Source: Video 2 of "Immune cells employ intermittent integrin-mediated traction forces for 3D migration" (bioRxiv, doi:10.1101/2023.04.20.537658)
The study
The authors film human immune cells in three-dimensional matrices, in tissue and in reconstituted collagen gels, and study how the cells move and how they interact mechanically with the matrix.

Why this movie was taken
It is part of the experiments in real tissue. NK92 cells (a human natural killer cell line, no drug treatment mentioned) were seeded on the fibrous extracellular matrix side of human amniotic membrane and imaged at 37°C after entering that layer. Left panel: confocal reflection, showing matrix fibres in grey to white, with the calcein-stained NK92 cell as a red overlay. Right panel: transmission channel of the same field. A single z-plane, one frame every 30 s, clock 00:00:00 to 00:17:30. Scale bar 20 µm.

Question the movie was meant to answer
How do the cell's position and shape change over time in this tissue, and what, if anything, happens to the surrounding matrix?

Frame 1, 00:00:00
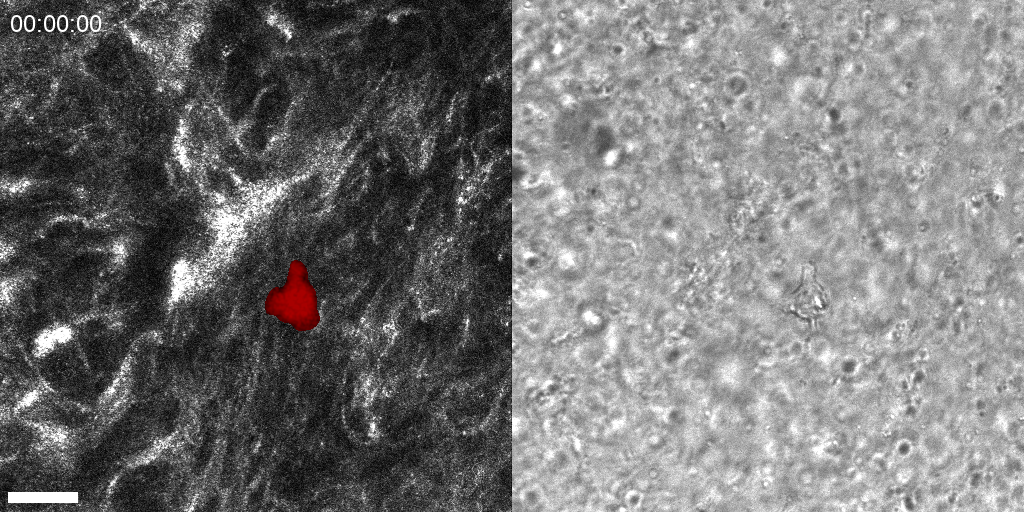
An NK92 cell, a human natural killer line, sits inside the collagen-rich stroma of amniotic membrane, a native matrix whose fibres vary in density and direction. NK cells must search tissue for targets. In other three-dimensional matrices, lymphocytes typically do this by amoeboid migration: actin polymerisation or pressure-driven blebs extend the front, actomyosin contracts the rear, and adhesion is weak. The nucleus, the stiffest large part, usually limits passage through narrow pores. Such a cell could slip through existing gaps, or it could push and pull fibres aside; watching cell and fibres together tests which.

At the start the cell is alive, with an intact membrane, since it retains calcein. It is not rounded: a body roughly 15 µm wide carries a narrow, blunt extension, making it about 20 µm long, plus a broader lobe on one flank. This suggests an active or confined cell, but one frame cannot show which end leads. The cell lies in a region of fine fibres, many running roughly along its long axis, near a dense, strongly reflecting bundle that it does not appear to touch. No fibres are clearly bent around it, though the reflection signal is grainy, misses steeply tilted fibres, and shows only one plane. This is the reference for later displacement.

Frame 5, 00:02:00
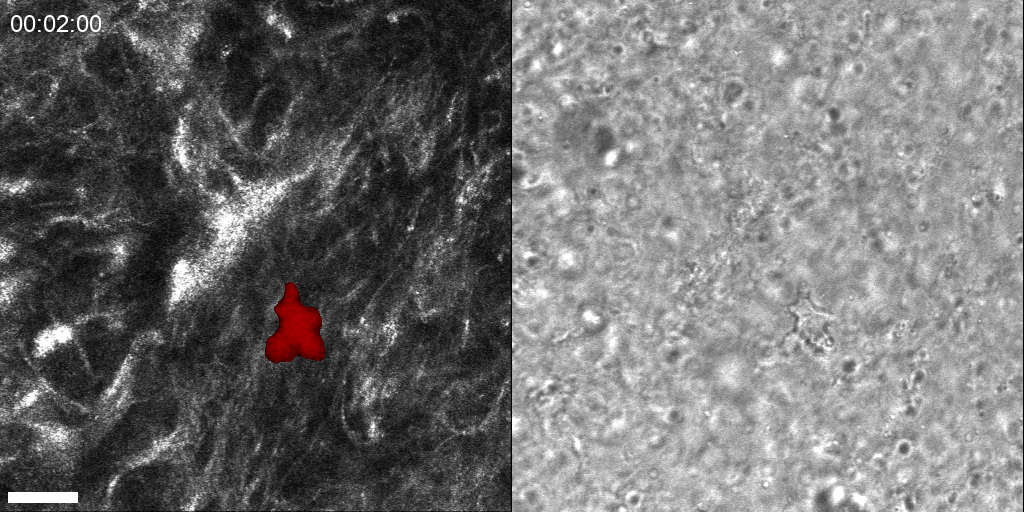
The NK92 cell is migrating, and its direction is now clear: the broad end leads and the narrow, blunt extension trails like a uropod. In two minutes its body advances roughly 8 µm, about 4 µm/min, in the general direction of the fine fibres. The front changes faster than the body moves. It puts out a thin spike, replaces it with a blunt lobe within 30 s, and then spreads several lobes, ending with two leading lobes separated by a notch. The old flank lobe stays nearly in place while the body moves past, then shrinks near the rear.

This fits amoeboid probing, with short-lived actin-driven protrusions and probably actomyosin pulling the rear in. The forked front may be testing two gaps around an obstacle, though no fibre is resolved in the notch. The nearby dense bundle does not shift. The fine fibre texture varies, but no consistent push or pull stands out, so passage through existing spaces remains possible.

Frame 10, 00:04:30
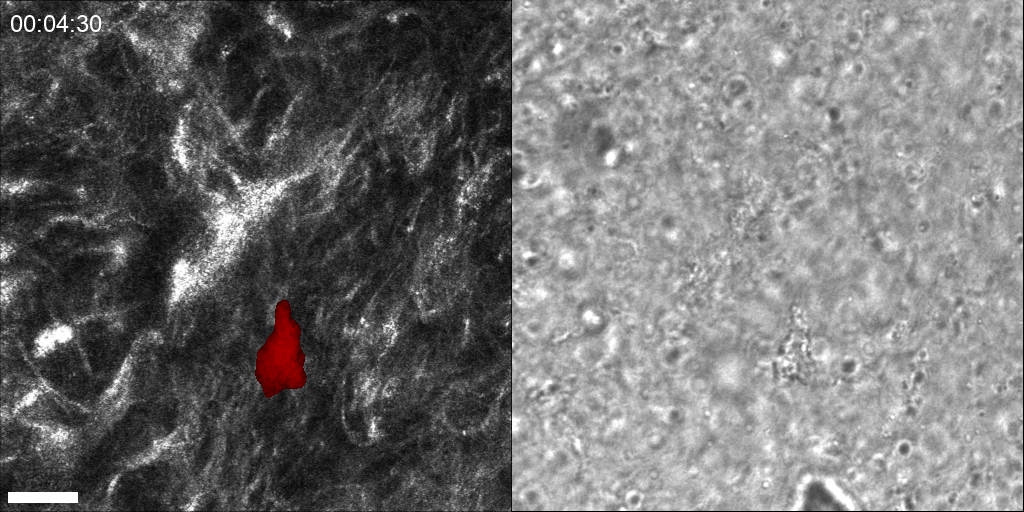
The NK92 cell keeps migrating in the same direction, and its forked front is settled by one branch winning. One leading lobe extends while the other stops advancing and becomes a bulge on the flank by 03:00. The front then broadens with fresh lobes before the body narrows. This fits competition between protrusions, probably decided by local actin activity, available space or both.

The body advances about 8 µm in 2.5 min, near 3 µm/min, but front and rear do not move together. Both move until 03:30; then the narrow rear stays almost fixed while the front creeps on, stretching the cell from roughly 23 to 27 µm. The uropod-like tail may be adhering, caught between fibres, or awaiting contraction.

The dense bundle ahead of and behind this stretch of travel gives no sign of load: it stays within about 0.1 µm of its place, and neither the fibres near the advancing front nor those near the pinned tail show a coordinated shift above about 0.2 µm. The texture beside the cell changes as it passes, while the distant matrix stays steady. For now the cell appears to use existing space with little traction.

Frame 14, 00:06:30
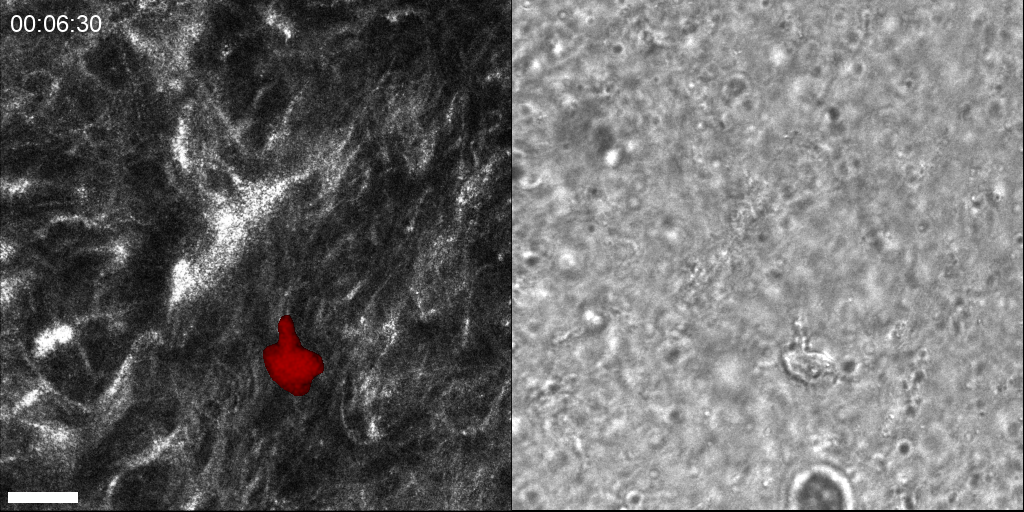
The NK92 cell stalls and contracts along its long axis rather than advancing. The stretched rear is released first: the tail tip comes in by about 3 µm in the first minute while the leading lobes flatten and pull back by about 2 µm, shortening the cell from about 27 to 22 µm. The body meanwhile widens from roughly 14 to 17 µm, leaving a stubby uropod-like tail behind distinct shoulders. This fits actomyosin contraction pushing cytoplasm into the body, and argues against a firmly anchored tail. The front may have met a tight gap, with the nucleus held up, or simply lost protrusive drive; the nucleus is not labelled.

From 06:00 to 06:30 the cell extends a new blunt lead and a flank lobe, both biased toward the bright patch of fibres, so it is probing for another path.

The matrix gives the first hint of a pull. Fibres just ahead of the front, and more weakly the bright patch and the dense bundle behind, shift toward the cell by about 0.2–0.3 µm, while matrix far to the sides barely moves. The shift is close to the limit of what this plane resolves, but it points at the cell, as expected if the contracting cell has some grip on the fibres.

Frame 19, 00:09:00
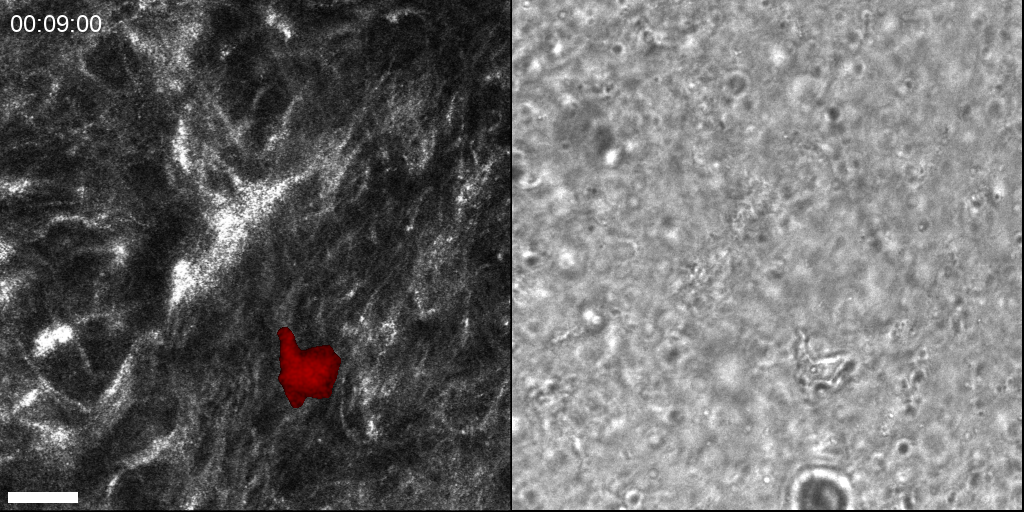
The NK92 cell abandons one protrusion, tries another sideways, and meanwhile pulls on the matrix. The flank lobe of 06:30 is withdrawn by 07:30 as the old front extends and the cell narrows from about 17 to 14 µm. From 08:00 a new broad lobe grows from the same flank, spreads sideways and partly rearward by 09:00, and leaves a deep notch beside the tail. The old front persists as a small blunt point.

Protrusive activity, probably actin-driven, has therefore shifted to the flank, and cytoplasm has followed: the body's far edge moves in by about 4 µm as the lobe advances. The tail shortens mainly between 08:00 and 08:30, then holds, so it remains a rear while the front explores.

Fibres ahead of the front move back toward the cell by about 0.7 µm, the bright patch and the curved fibre beside the lobe by about 0.4–0.5 µm, and the dense bundle behind by about 0.2 µm, also toward the cell. The patch thus moves against the growing lobe, so it is being drawn in rather than pushed away. Distant matrix to the sides barely shifts, which argues against stage drift. The cell is making almost no net headway while it loads the fibres, probably through actomyosin contraction with some adhesive or wedged hold.

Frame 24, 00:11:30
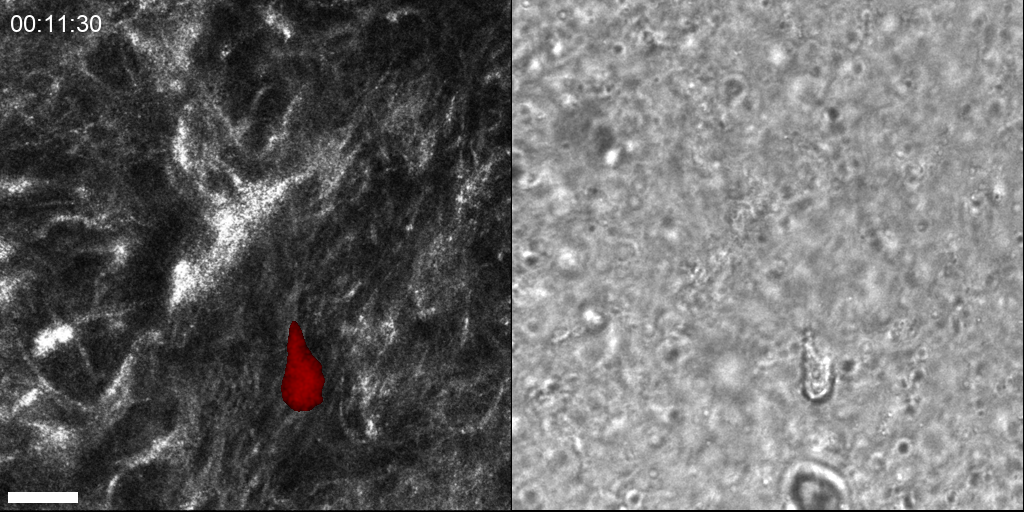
The NK92 cell withdraws its side lobe and repolarises along its earlier, fibre-aligned axis while it continues to pull the matrix in. From 09:30 the lobe draws in and the notch beside the tail fills out. The cell narrows from about 18 to 12 µm as the original front regains cytoplasm. Small lobes still appear at 10:30 and 11:00, but the front's roughly 3 µm advance is mostly withdrawn by 11:30, leaving a smooth, rounded front and a tapered tail.

This is reshaping with little net travel. The tail tip does not follow; it swings sideways and lengthens rearward by about 2 µm. Cortical contraction probably emptied the lobe and pushed cytoplasm along the fibre axis, where confinement may favour an elongated shape.

The bright patch beside the withdrawing lobe moves with it, by about 0.3 µm, and fibres ahead of the front come in by a further 0.5 µm or so. The dense bundle behind creeps toward the cell by about 0.2 µm. The poor progress therefore does not look like slipping without grip. A stalled cell that narrows while drawing fibres inward fits one held up in a tight gap and pulling, although the pore itself is not resolved.

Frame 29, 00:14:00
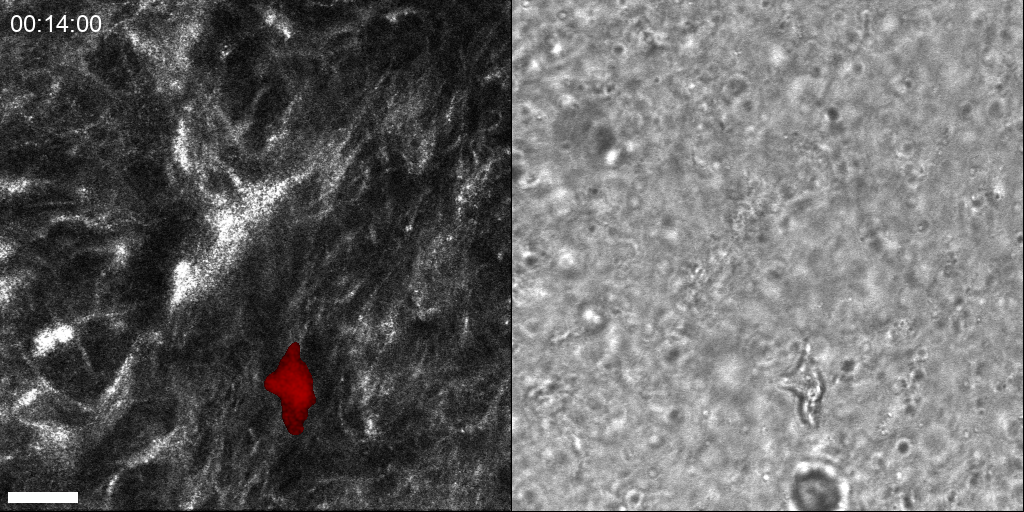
The NK92 cell resumes migration along its earlier axis after another round of probing on both flanks, with the matrix around it still being drawn in. It first shortens from about 26 to 23 µm and puts out a lobe beside the tail, on the flank facing the bright fibre patch. By 13:00 that lobe has mostly collapsed and a spike has formed on the opposite flank, widening by 13:30 into a lobe split from the front by a notch. The front then wins, gaining roughly 3 µm in the last 30 s as the side lobe narrows.

The tail comes in mainly from 12:30 to 13:30, by about 5 µm, just before this push. Rear contraction probably drives cytoplasm forward while actin builds the front, though neither is labelled. Front and tail each end 6–7 µm further on, so the stall at 11:30 was not a fixed barrier.

Fibres ahead move back toward the cell by another 0.6–0.7 µm, and fibres and the dense bundle behind it move forward by about 0.3 µm, so the matrix is shortening along the cell's axis from both ends. The pull is strongest along the direction of travel and weak at the flanks. Rear contraction may therefore be tensing the fibres as well as moving cytoplasm.

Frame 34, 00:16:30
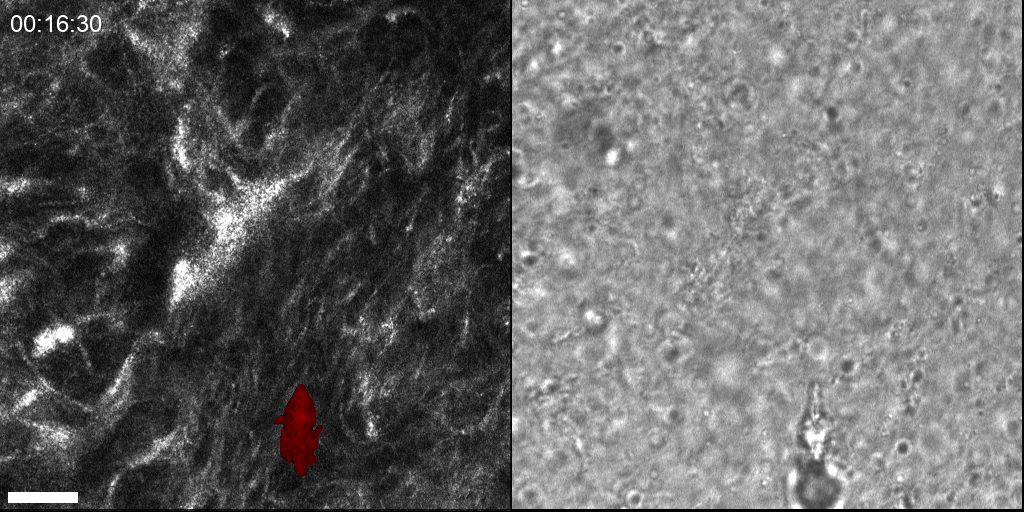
The NK92 cell squeezes, lets go of the matrix and makes its most sustained run so far: front and tail each end about 12 µm further along the fibre axis, near 4.7 µm/min. The competing side lobe is gone by 14:30, when the body is only about 10 µm wide, its narrowest yet, and fibres ahead and behind have been drawn in slightly further. Progress is slow until 15:00. The body then jumps about 4 µm in 30 s and widens again into a wedge with a broad front and tapered rear. A narrower lobe later extends 5–6 µm in 30 s, and small knobs, perhaps blebs, stud both flanks.

Between 15:00 and 16:00 the matrix springs back. Fibres ahead of the cell move forward by about 1 µm, the dense bundle behind moves rearward by about 0.5 µm, and the bright patch and curved fibre move away by about 0.4–0.5 µm, while matrix far to either side hardly moves. Recoil in opposite directions from the cell is hard to explain by drift, or by the front merely pushing fibres, and fits sudden release of tension. The cell had probably been pulling itself through a narrow gap and then broke free; loss of grip or a drop in contraction would look alike. Stored strain in a squeezed nucleus could add to the speed-up, as in tumour cells leaving pores (PMC6627020), but the nucleus is not marked here.

In transmission, the front now overlaps a rounded, out-of-focus body about 15 µm across, which from 15:00 sends an extension toward the NK92 cell. It is probably another cell at a different depth, so contact is not shown. The fading calcein signal may reflect bleaching or movement out of focus.

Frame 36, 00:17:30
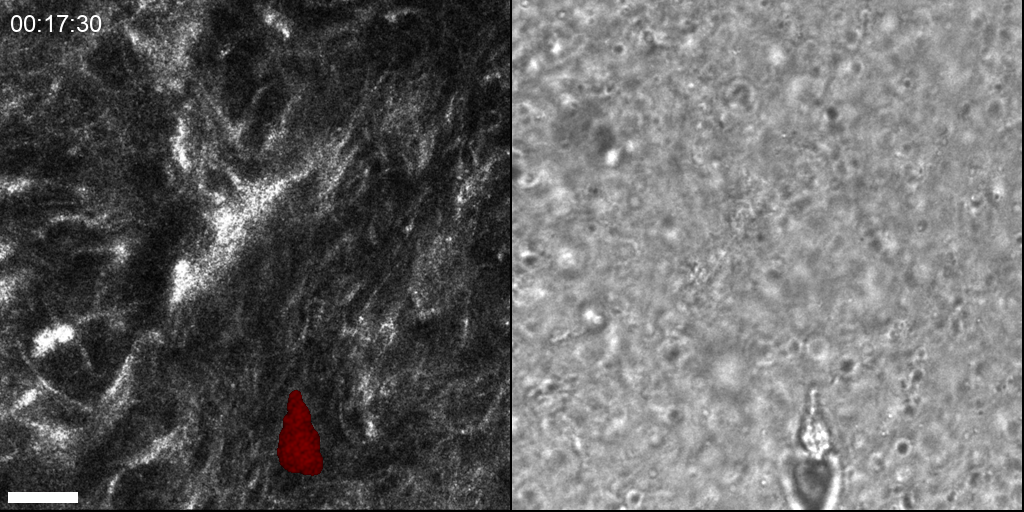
The NK92 cell ends its run with its rear drawing in and its visible front halted. The narrow leading lobe collapses into a broad, blunt front that does not advance, while the tail comes in by about 1.5 µm. The small flank knobs of 16:30 give way to wider bulges by 17:00, and by 17:30 these have smoothed into a wedge. Such rapid turnover fits blebs or short-lived lobes being reabsorbed as the cortex contracts, though cortex and actin are unlabelled.

In transmission, the granular front abuts the rounded dark body, which lengthens and tapers as if reshaping itself. This body has lain ahead of the NK92 cell, as a separate out-of-focus object, since early in the movie, so it is not the cell's own front. It is probably another cell, and it could be blocking the way, but one plane cannot show whether the two touch or only overlap at different depths.

The matrix does not recoil further. The dense bundle and the bright patch edge back toward the cell by no more than about 0.2 µm, which could be a weak new pull but is too small and brief to call.

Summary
The NK92 cell moves through amniotic stroma in an amoeboid style, but it also pulls on the matrix for several minutes and then lets go. With its broad end leading, it first advanced at 3–4 µm/min and stretched from about 20 to 27 µm by 04:30, without a clear pull on the fibres. It then shortened and stalled. Side lobes formed and failed, including a broad one at 09:00, and by 11:30 the cell was back on its earlier axis. From about 05:30 to 14:30, fibres ahead of and behind it were drawn toward it. At 14:30 the body was narrowest, about 10 µm. Between 15:00 and 16:00 the fibres sprang back in both directions while the cell jumped forward and widened, giving its best run, near 4.7 µm/min, until its visible front halted beside a second, out-of-focus body. Net displacement was about 40 µm, or 2.3 µm/min. Actomyosin contraction probably drives the pull, though no force or molecule is reported here.

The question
Position and shape are clear: the cell travels mostly along the local fibre direction, changing from compact (00:00) to elongated (04:30), side-lobed (09:00), spindle-like with a flank spike (14:00), narrow (14:30) and wedge-shaped (17:30). The matrix also answers. During the stall, fibres just ahead came back toward the cell by about 2 µm in all, and the dense bundle behind moved toward it by about 1 µm. Roughly half of each shift was reversed at 15:00–16:00. The movement pointed at the cell from both ends, was strongest along its axis, reached tens of micrometres, and was nearly absent far to the sides. Stage or focus drift explains this poorly. So the cell does not only slip through existing space: it grips the fibres, pulls, then releases. One plane cannot give the full deformation, its force, or whether lasting remodelling occurred; the reflection images look averaged over neighbouring frames, so the release is timed only to about 30 s.

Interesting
The order of events is pull, narrowing, release, then fast advance. The cell may have hauled itself through a tight gap. I am confident in the displacement and its timing, less so in the pore, which is not resolved. A nuclear label and z-stacks would show whether the nucleus is what gets stuck.

Amoeboid leukocytes can migrate without integrins (PMC9072638), yet a pull that reaches the dense bundle needs some hold. It could be integrin adhesion, or blebs and lobes wedged between fibres. Blocking integrins and, separately, myosin or ROCK while tracking the fibres would separate grip from contraction.

The fibre recoil is incomplete. Leftover displacement may mean remaining tension, pushing by the passing cell, or plastic rearrangement of collagen. Relaxing all contraction at the end with an actin or myosin inhibitor would tell.

The second body enters the field at about 01:00, changes shape and extends toward the NK92 cell from 15:00. It is probably another cell at a different depth. Its own traction could add to the forward recoil of the fibres, but not easily to the rearward recoil behind the NK92 cell. Volumetric imaging of both cells would test this.

